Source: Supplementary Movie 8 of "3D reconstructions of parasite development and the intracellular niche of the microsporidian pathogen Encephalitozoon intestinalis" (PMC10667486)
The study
The authors use serial block-face electron microscopy and light microscopy to follow E. intestinalis, a fungus-related parasite that lives inside host cells and replicates within a parasitophorous vacuole, and to examine how it relates to host organelles.

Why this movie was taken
Electron microscopy and fixed cells give only still snapshots, so living cells were filmed. It shows an infected Vero cell (monkey kidney line) expressing DsRed targeted to the mitochondrial matrix (red = host mitochondria), overlaid on differential interference contrast (DIC, grey). The parasites carry no fluorescent marker and can be followed only in DIC. Spores were added to the dish at 30 per cell; imaging followed a medium change at 6 h post-infection. Spinning disc confocal, 60x objective, single merged panel. The printed clock runs from 00:00 to 34:20, read as hours:minutes, about 10 min per frame (worked out from 207 frames). That clock zero is about 6 h post-infection is likely but not stated. No scale bar.

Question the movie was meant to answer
Does the host mitochondrial network change over the course of infection and, if so, how, when and where in the cell?

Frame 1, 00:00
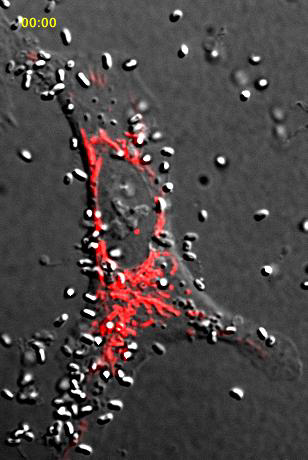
This Vero cell has been exposed to *Encephalitozoon intestinalis*, a parasite that has lost oxidative phosphorylation and depends on its host for much of its ATP. From other work, a spore fires a coiled polar tube and delivers its sporoplasm into the host, where the parasite multiplies inside a parasitophorous vacuole, first as meronts and then as sporonts that mature into new spores. Host mitochondria normally move along microtubules, divide and fuse. The film asks whether a growing vacuole merely displaces this network, or whether the network also fragments, clusters or loses mass.

For now the network looks largely intact. Matrix DsRed marks separate and branching tubules that hug the smooth oval nucleus, with its irregular nucleoli, and fan out most densely on one side of it. Only a few mitochondria reach into the long processes, and the short or round pieces among the tubules could be fragments or tubules crossing the focal plane.

The bright, refractile rods on the cell and on bare glass are most likely inoculum spores, so their presence does not prove infection. I cannot identify a vacuole with confidence. If the clock starts near 6 h, an early one would probably hold only a few low-contrast parasites, easily hidden among the spores and host vesicles.

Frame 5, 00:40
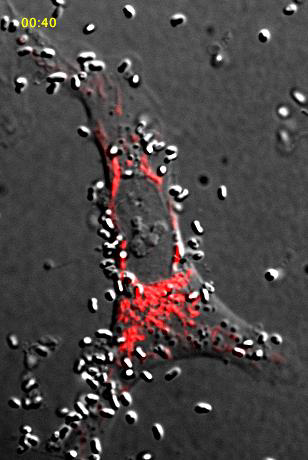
The host cell is moving and rearranging its mitochondria. Its nucleus and perinuclear cytoplasm have shifted toward the denser mitochondrial mass, while the flattened tip of the side process ruffles at 00:10 but keeps its reach. Against the nuclear pole, the straight tubules that fanned outward have become a tighter mesh of shorter, bent pieces, mostly within the first 20 min. Mitochondria thin out along the nuclear flanks, yet fine strands still reach into the opposite process, so the network has not collapsed completely.

Motor-driven transport and the pull of the moving cell body could probably produce this. Fission may contribute, but tubules bending or crossing in one optical plane would also look short. I would not attribute the change to infection yet: no enlarging parasite-filled compartment persists within the network. The small round bodies now prominent in the side process are probably host vesicles or lipid droplets, while the spores that travel with the cell margin are probably adhering to its surface.

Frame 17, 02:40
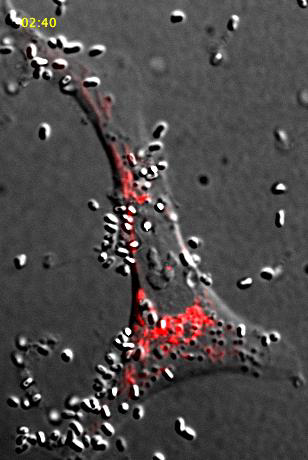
The host network is still dynamic and can reverse its shape, which weakens the case for lasting fission. By 01:00 straight tubules have reappeared in the dense mass and along the long process, and at 01:40 the mass again sends long, branching tubules toward the side process. The short, bent pieces at 00:40 were therefore mostly a passing arrangement.

From about 02:00, the nucleus moves further toward the broad end of the cell and the mitochondria there become a shallower band against its pole, with scattered pieces among the droplet-like bodies. Mitochondria at the opposite pole gather into a compact group, and those on one nuclear flank largely disappear from view. Nuclear movement, changing cell shape and microtubule transport probably redistribute them together. The smaller DsRed area need not mean lost mass, since mitochondria above or below the optical plane would be missed.

I still see no persistent, enlarging vacuole, so nothing here ties the rearrangement to parasite growth.

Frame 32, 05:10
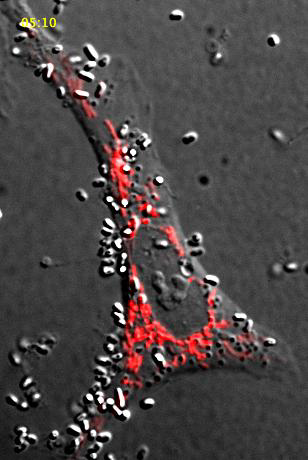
The host network now wraps the nucleus again instead of massing mainly at one pole. Tubules follow the broad-end pole as a continuous cup by 04:00. By 05:10 they line much of both flanks, while larger bundles gather at the opposite pole and extend into the long process. The nucleus has edged further toward the broad end, so mitochondria there are probably being packed around it as microtubule transport supplies the process.

Some of this recovery is optical: near 03:30 the whole cell is out of focus and DsRed almost vanishes, then returns. This supports the earlier caution that missing flank mitochondria were not lost, and brightness cannot be read as mass here. Many tubules remain long and branched, arguing against wholesale fragmentation.

A small, pale-rimmed oval body persists beside one nuclear flank. It could be a spent spore coat or a vesicle. An early vacuole is possible, but it does not clearly enlarge, so I would not yet link the network's changes to parasite growth.

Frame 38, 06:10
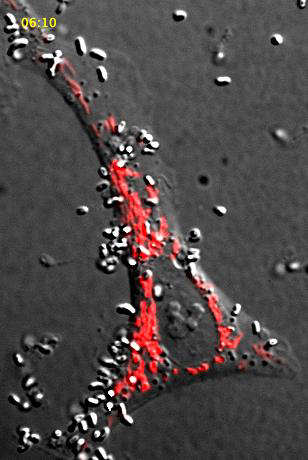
The nucleus has pushed almost against the broad-end margin, and the mitochondria once cupped around that pole have been redistributed around it. The margin hardly moves, so the cytoplasm between it and the nucleus narrows. The cup is still thick at 05:20 but breaks up by 05:40, leaving a thin row of short pieces at 06:10. Meanwhile, mitochondria become a dense bundle along one flank and a thinner strand along the other, and a large mass follows the retreating opposite pole into the space it vacates.

Dynein, kinesin and actomyosin forces on the nucleus probably drive this, with mitochondria squeezed aside or carried along microtubules. Fission may contribute to the pieces at the pole, but tubules elsewhere remain bundled and elongated, so I see no network-wide fragmentation.

The pale-rimmed body stays near the cell edge as the nucleus slides past, so it is probably not firmly attached to the nuclear envelope. It has not clearly enlarged, and no vacuole explains this displacement.

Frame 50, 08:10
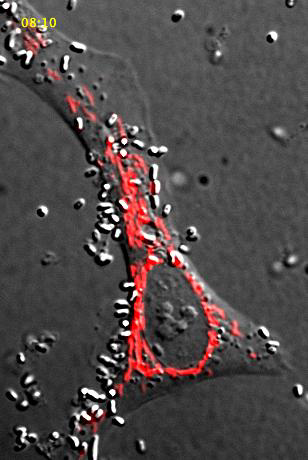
The mitochondria rebuild a nearly closed shell around the nucleus, which stays pressed toward the broad end and barely moves. The opposite pole is capped first, by a long curved tubule at 06:50. The broad-end pole stays patchy through 07:10, gains slender tubules at 07:30 and is lined almost continuously at 08:10. Meanwhile the thick flank bundle becomes narrower and lies closer to the nucleus. The short pieces at that pole at 06:10 were therefore not the start of lasting fragmentation. With the nucleus now still, microtubule transport probably brings tubules back into the gap, and fusion may join them, though neither is resolved at this interval.

Refractile spores cross the nuclear area between 06:10 and 07:10 and later leave it, consistent with spores carried over the cell surface rather than held in a vacuole. An oval, low-contrast body now lies beside the nucleus just inside the shell near the broad-end pole. It is only about spore-sized, so I still cannot identify a growing vacuole.

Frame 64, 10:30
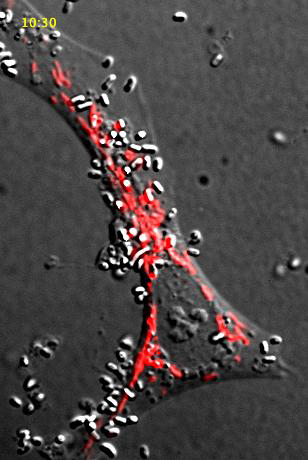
The mitochondrial shell opens again at the broad-end nuclear pole, this time while the nucleus and its nucleoli stay nearly in place. A gap appears on one side of the pole by 08:30, the row is patchy by 09:00, and from 09:20 only a few short pieces remain. Tubules meanwhile collect at the two cell corners beside that pole; by 10:30 one group feeds a thin strand into the lower process. The flank bundle leading there thins as the cell edge draws in.

Microtubule transport toward the corners, with cytoplasm squeezed between nucleus and margin, probably explains this better than fission, since elongated tubules persist and this pole has emptied and refilled before.

The vacated pole does not stay bare. The oval body noted earlier keeps its size, but by about 09:40 it has at least one similar neighbour, and from about 10:10 more low-contrast, spore-sized ovals appear against the nucleus, roughly half a dozen by 10:30. They are larger and more elongated than the dark, round droplets of the side process, so early parasites are likelier than host vesicles. Focus changes or passing spores could account for some, and no vacuole boundary is resolved.

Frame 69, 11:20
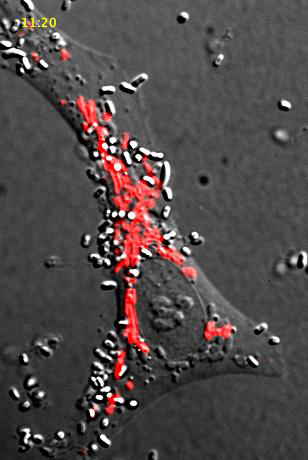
The mitochondria withdraw further from the broad-end side of the nucleus and consolidate in the dense mass beyond its opposite pole. The last tubules at the broad-end pole disappear from view by 11:20. On the outer flank, a strand that nearly reached the corner cluster at 10:40 shortens toward the mass, ending as a rounded piece and leaving the cluster isolated. The lower-process strand is continuous until about 11:00, then separates into pieces, and mitochondria also retreat along the long process. The nucleus meanwhile backs away from the broad-end margin, so squeezing there cannot be the whole reason that pole stays empty. Net transport toward the mass is probably contributing; local fission is possible, but long parallel tubules persist elsewhere.

The low-contrast ovals now form a row of roughly eight to ten along the vacated pole and move with the nucleus, so they are probably inside the cell. Their similar size and rising number make early parasites, probably meronts, the best reading, and their presence may help keep mitochondria out. Internalised spores or host vesicles remain possible, because no enclosing vacuole membrane is resolved.

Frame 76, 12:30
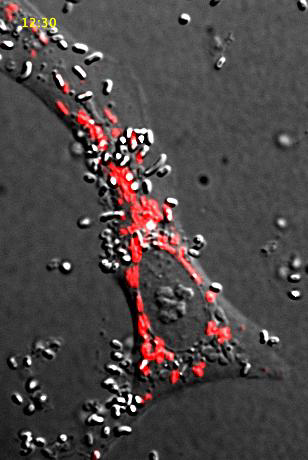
The host network reverses again: mitochondria return along both nuclear flanks toward the broad-end pole, while the nucleus continues its slow drift away from that margin. On the inner flank a tubule bundle gathers at the lower corner, branching and thickening by 12:10, then short pieces spread into the emptied pole by 12:20. The outer-flank strand lengthens toward the isolated corner cluster until about 12:10, then partly separates into pieces. Mitochondria in the lower process dwindle, probably drawn back into the corner. The withdrawal at 11:20 was therefore another temporary swing in transport.

By 12:30, however, many tubules in the flanks and dense mass look shorter and thicker, and the inner-flank strand is beaded. The pieces that re-enter the pole are short and thick, unlike the slender tubules that lined it at 08:10. Fission or swelling is possible, but focus and bending could contribute, so the test is whether long tubules return.

The ovals at the pole keep their place near the nucleus and become more numerous and crowded, filling the gap that opens between nucleus and margin. That fits meronts dividing inside the cell, although focus may reveal some of them and no vacuole boundary is resolved.

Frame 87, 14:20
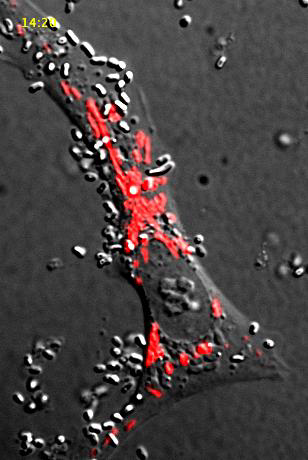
The main host network recovers its long tubules, so the thick, short look at 12:30 was not a lasting cell-wide change. By 12:50 the inner-flank strand is continuous and slender, and the dense mass again shows curved, branching tubules. By 13:20–13:40 straight bundles extend well into the long process. Recovery fails at the broad-end pole, where the pieces that entered among the ovals at 12:20 stay short or rounded to 14:20. Lasting fission or swelling may therefore have begun there, next to the probable parasites.

The nuclear flanks then empty again. The inner strand breaks beside mid-nucleus at about 13:20, and the gap widens until, by 14:20, a wedge-shaped corner group is separated from the main mass. The outer strand also shortens toward that mass, leaving rounded pieces near the broad-end pole. Opposing microtubule transport probably pulls the strands apart; local fission could help sever them.

The low-contrast ovals now crowd the space between nucleus and margin, lying between and beyond the isolated mitochondria. Their continued increase strengthens the case for multiplying meronts, though no vacuole membrane is visible. The refractile spores clumped over the mass disperse, consistent with attachment to the cell surface.

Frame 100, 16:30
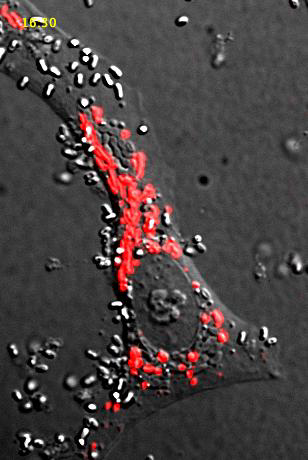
The mitochondria now skirt a compact parasite cluster, the clearest candidate yet for a parasitophorous vacuole. At the base of the long process, about half a dozen smooth, low-contrast elongated ovals become distinct from about 15:00; by 15:40 several have pinched waists, and by 16:30 there are about eight or nine, still packed together, with mitochondria along both sides and few among them. They lack the refractility of spores, so they are probably meronts, and the pinching suggests division. Overlying spores partly hid this site at 14:20, and I see no clear membrane, so part of the increase could be clearer visibility.

On the inner nuclear flank, the corner group and main mass reach toward each other and almost rejoin by 15:20. By 15:50 the link has broken: the main mass keeps a thick strand to mid-nucleus, while the corner group retracts. Near the broad-end pole, most mitochondria are rounded by 16:30, lodged among the crowded ovals there, as they were two hours earlier. Local fission or swelling explains this persistence better than a passing transport change. Elongated mitochondria persist in the main mass and farther along the long process, so fragmentation is not cell-wide.

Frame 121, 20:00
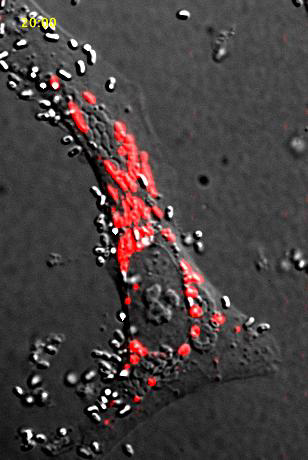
The parasite cluster at the base of the long process is now probably a growing parasitophorous vacuole. Its smooth, low-contrast ovals have gone from about eight or nine to a dozen or more, tightly packed like cobbles along the process, and the group stays together as it shifts away from the nucleus. That fits dividing meronts, although focus could reveal hidden ones and no membrane is resolved. The continuous mitochondrial strand along its inner side shortens to a few pieces, mostly by 18:50, while mitochondria bunch on its nuclear side, so the vacuole probably displaces them.

At the broad-end pole, mitochondria stay rounded throughout, and by 20:00 several sit between the nucleus and a rounder cluster of ovals that may be a second vacuole. The inner-flank strand nearly bridges the nucleus at 18:50, then retracts again, so transport continues. But the main mass now holds mostly short, thick rods. Across the cell, roughly three quarters of the separate mitochondria are nearly round, against about a quarter at 06:30–10:30, and they are about a third wider, so swelling or contraction probably accompanies fission. Lasting infection, long imaging or both could cause it; in cells infected with the related E. hellem, fragmentation also rises between 12 and 48 h [PMC9321008].

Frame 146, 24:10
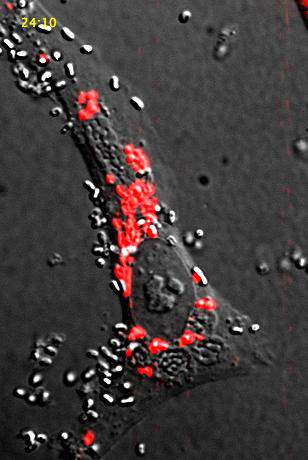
The parasites now occupy several probable parasitophorous vacuoles, and host mitochondria are being pushed into the spaces between them. At the broad-end pole, the crowded ovals resolve from about 22:50 into at least three compact clusters, one sharply rounded by 24:10. This confirms that the ovals which first lined the pole near 10:30 were parasites, whereas the small round droplets stay scattered in the outer cytoplasm. Separate invasions are plausible at 30 spores per cell, but splitting or changing focus could also separate clusters.

Rounded mitochondria that lay scattered among and beyond these ovals until 22:00 mostly disappear from there, while a row remains wedged against the nucleus. In the long process, the cobbled vacuole persists, and the mitochondrial mass on its outer side shortens, leaving one cap at its far end and most mitochondria on its nuclear side. Displacement by vacuoles fits both sites.

The inner-flank strand lengthens until 22:50, then retracts, so transport continues. By 24:10, however, the main mass is largely globular, making persistent fragmentation or swelling more likely. Infection and light damage remain inseparable here.

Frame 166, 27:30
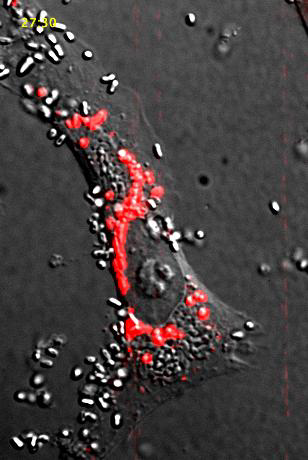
The parasites at both ends of the cell are probably still multiplying. At the broad end, between the nucleus and outer corner, a few larger elongated bodies give way to many smaller ovals that fill most of that cytoplasm by 27:30, blurring the borders between clusters. In the long-process vacuole, the smooth cobbles likewise become smaller, brighter bodies from about 25:00. Meronts dividing and becoming sporonts would explain both; focus may contribute, and none yet has the refractility of a mature spore.

The host mitochondria still move around these vacuoles. The inner-flank strand reaches the broad-end pole by 25:20, while the separate pieces there join into a nearly continuous row against the nucleus. The strand then thins and has parted near the corner by 27:30, but the row remains, as if confined between nucleus and parasites. The main mass narrows into a band beside the long-process vacuole, which shifts toward the nucleus without obvious growth.

The slender flank strand tempers my 24:10 reading: rounding is not uniform or fully irreversible. Globular mitochondria persist mainly at the outer flank, among the parasites, and in the long process.

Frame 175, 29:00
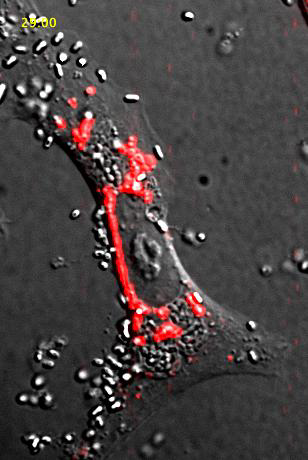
The host cell re-links its inner-flank mitochondria into one long strand, so transport and probably fusion still work late in infection. The gap near the broad-end corner narrows by 28:00 and is bridged by about 28:30; the strand then becomes slender and straight as the nucleus shifts toward the long process, which may also stretch it.

At the broad-end pole, the parasites again resolve into separate compact clusters, one directly against the nucleus. The mitochondrial row breaks up from about 28:00, and thick pieces now run outward between clusters, partly encircling the one at the inner corner. My 27:30 idea that the row was confined between nucleus and parasites was therefore wrong: it can enter the spaces between vacuoles. Clusters shifting, with mitochondria squeezed or transported between them, would explain this.

Beside the long-process vacuole, the mitochondrial band contracts into a globular clump, so swelling or fragmentation remains local. A few bright bodies there could be maturing spores, but overlying inoculum is equally likely.

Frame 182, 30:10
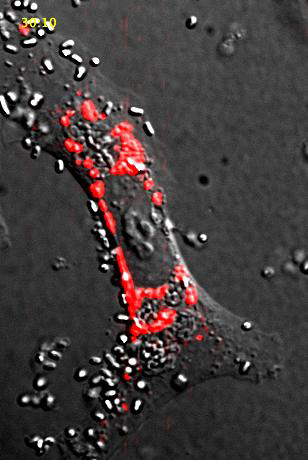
The host cell's newly joined inner-flank strand comes apart again, but only in its half nearest the long process. It is continuous at 29:20, beaded and thinning by 29:40, and a chain of separate rounded pieces by 30:10, while the broad-end half stays long and slender. The nucleus keeps shifting toward the long process, so stretching alone is a poor explanation. Local fission or swelling fits better, though focus could hide thin links.

Mitochondria also spread around the parasites. The cap at the far end of the long-process vacuole extends and breaks up from about 29:20, and its rounded pieces now line the inner side, leaving the vacuole nearly ringed without obvious growth. At the broad end, a row re-forms against the nucleus and joins a thicker band beyond it, framing one compact cluster. Crowding between vacuoles and transport probably produce this; it need not mean direct attachment.

Some elongated bodies inside both parasite groups look brighter, suggesting maturation, but overlying spores remain possible.

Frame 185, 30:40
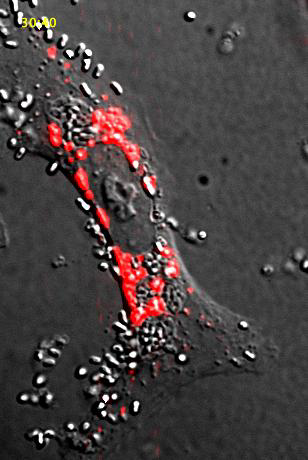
The host cell carries its nucleus and the parasites beside it further toward the long process, and the mitochondria rearrange around this shift. The broad-end pole pulls away from its corner, most quickly after 30:30, and mitochondria fill the vacated cytoplasm. The inner-flank strand's tip barely moves, but its base thickens into a mass as the row and the frame around the parasite cluster there break into lumps. Local recoil or bunching as the nucleus leaves is likely, with fission possible. Along the flank, the rounded pieces stay separate, so the break has not healed.

The ring around the long-process vacuole proves temporary: the cap at its far end joins the outer mass by 30:30, leaving that end bare, while the mass spreads over the nuclear pole and down the outer flank. Elongated, brighter bodies remain grouped inside this vacuole as it travels, making chance overlap with surface spores less likely and sporogony more plausible. Neither parasite group clearly enlarges.

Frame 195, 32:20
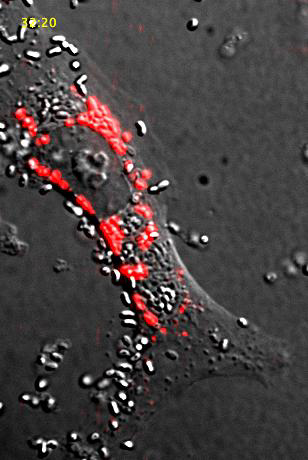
The host cell keeps hauling its nucleus toward the long process, quickly until about 31:10, then after a near pause again by 32:20, and the parasite clusters at both poles move the same way. The broad-end vacuoles are therefore probably held in the perinuclear cytoplasm, perhaps by cytoskeleton, rather than anchored near the corner.

As these clusters advance, the mitochondrial mass between them splits into separate clumps, with a short row left along the inner side of the outermost cluster. At the other pole, the nucleus pushes between the long-process vacuole and the inner margin, leaving nearby mitochondria as isolated spheres. The outer mass stretches down the nuclear flank but stays a pack of rounded units, and the inner-flank strand remains broken. Crowding moves these pieces, but lasting fission or swelling better explains their shape; light damage remains possible.

Bright rods stay grouped within the outermost broad-end cluster as it travels, so sporogony is now plausible there too.

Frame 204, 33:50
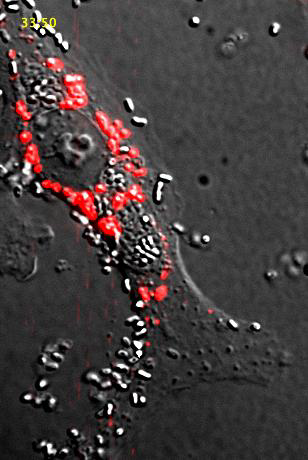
The host cell draws its broad-end parasites toward the long process faster than its nucleus. The nucleus slows and is almost still after 33:00 while the outermost cluster keeps coming, so the gap closes, and a small compact cluster ends up nested against a shorter, rounder nucleus. This refines my 32:20 reading: the vacuoles are not rigidly tied to the nucleus, and contraction or cytoplasmic flow from the retracting end probably carries them.

The mitochondria deform around this crowding. The outer mass narrows near 33:00 and parts by about 33:20, leaving a cap between nucleus and long-process vacuole and a separate flank pack. Other pieces lag behind the outermost cluster. The inner-flank strand remains a chain of rounded units, so its fragmented or swollen form now outlasts several redistributions, though light damage is not excluded.

In the outermost cluster, bright rods are stacked in the middle with duller ovals around them. In vacuoles of the related E. cuniculi, meronts lie against the membrane and spores differentiate in the lumen [PMC4233961]; a similar layout here would strengthen the case for sporogony, though E. intestinalis may not be arranged identically.

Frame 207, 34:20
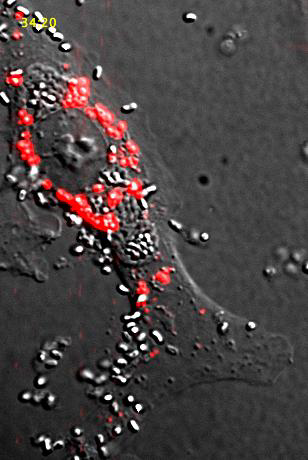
The parasites in at least three vacuoles now include refractile, spore-shaped rods, so sporogony is probably well under way. In the small cluster against the nucleus, bright dots at 34:00 become side-by-side rods by 34:10, while the outermost cluster keeps its stacked rods but shows more of them as dots. This looks like spores turning between end-on and side-on views as their vacuoles are squeezed or rotate, rather than multiplication. The long-process cluster keeps bright rods beside duller ovals, so maturation is probably asynchronous.

Around them the host mitochondria still move: lumps at the inner broad-end corner align into a thick band by 34:00, and the outer mass nearly rejoins the flank pack at 34:20. Most units nevertheless remain globular.

Over the movie, the network first rearranges reversibly, then is displaced around growing vacuoles and becomes largely fragmented or swollen, starting among the broad-end parasites. It stays clustered near them. Related Encephalitozoon species do promote host mitochondrial fission through DRP1 [PMC9321008], so an infection effect is plausible, but without an uninfected cell filmed alike, infection and light damage cannot be separated here.

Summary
*E. intestinalis* multiplies inside parasitophorous vacuoles while depending on its host for much of its ATP, and the host mitochondria must share the cytoplasm with these vacuoles. Until about 11:00, the Vero cell repeatedly rearranges a tubular network: it cups the nucleus, empties from one pole and refills (nearly closed shell at 08:10), probably through microtubule transport and nuclear movement. Spore-sized ovals, probably the first meronts in view, line the broad-end nuclear pole from about 10:10 and multiply there. A second group becomes distinct at the base of the long process from about 15:00 and roughly doubles by 20:00. Compact clusters resolve at the broad end by 24:10. Mitochondria are displaced around these probable vacuoles. Many become short or rounded, first among the broad-end parasites from about 12:20, then in the main mass by 20:00–24:10, although a long flank strand re-forms at 29:00 before breaking. Mostly between 30:10 and 33:00, the nucleus moves toward the long process, and the parasites follow. By 34:20, refractile rods inside at least three clusters suggest sporogony, while mitochondria persist mainly as globular units around the nucleus and vacuoles.

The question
The movie answers this partly. The network clearly changes. Early changes reverse (00:00, 08:10). Later, mitochondria lie beside and between the parasite clusters but seldom inside them (16:30, 29:00, 34:20), and tubules give way to rounded units, first at the broad-end pole and later across most of the cell. The nearly round share of separate mitochondria rises from about a quarter (06:30–10:30) to about three quarters (18:30–22:30), and they become about a third wider, so the change is not only redistribution. Clustering near parasites could reflect crowding, transport or attachment; in *E. cuniculi* infection, mitochondria bind the vacuole directly [PMC4233961]. DsRed brightness in one optical plane cannot establish mitochondrial loss. Without a comparable uninfected cell, this movie cannot show whether infection, light damage or 34 h of imaging caused the rounding. In the study's companion movie, one daughter of a dividing cell gains visible parasites and seems to develop coarser mitochondria than its sister in the same field, which shows no obvious parasites and looks finer to the end at 23:00. That favours infection, but it is one pair judged by eye. Clock zero is probably, not certainly, 6 h post-infection.

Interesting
First, mitochondria change shape unevenly. Rounded units sit among broad-end parasites while elongated ones persist elsewhere (14:20, 16:30), and a long strand re-forms at 29:00. Parasites may alter mitochondria locally; *E. hellem* and *E. cuniculi* promote fission through DRP1 [PMC9321008]. I am confident of the pattern, not the cause. Membrane-potential dyes, DRP1 inhibition and low-light uninfected controls would test fission against swelling.

Second, the broad-end parasites travel with the nucleus, then close on it (30:10 to 34:20). Vacuoles may be coupled to the perinuclear cytoskeleton, or simply carried by contraction and cytoplasmic flow. The movement is clear; coupling is speculative. Imaging labelled microtubules and actin, with brief depolymerisation or dynein inhibition, would separate these.

Third, refractile rods lie among duller ovals in the same cluster (34:20), suggesting asynchronous maturation, and separate clusters may arise from separate invasions or splitting. I am moderately confident about maturation, unsure about origin. Stage markers, a vacuole-membrane label and mixed infections with differently labelled spores would help.

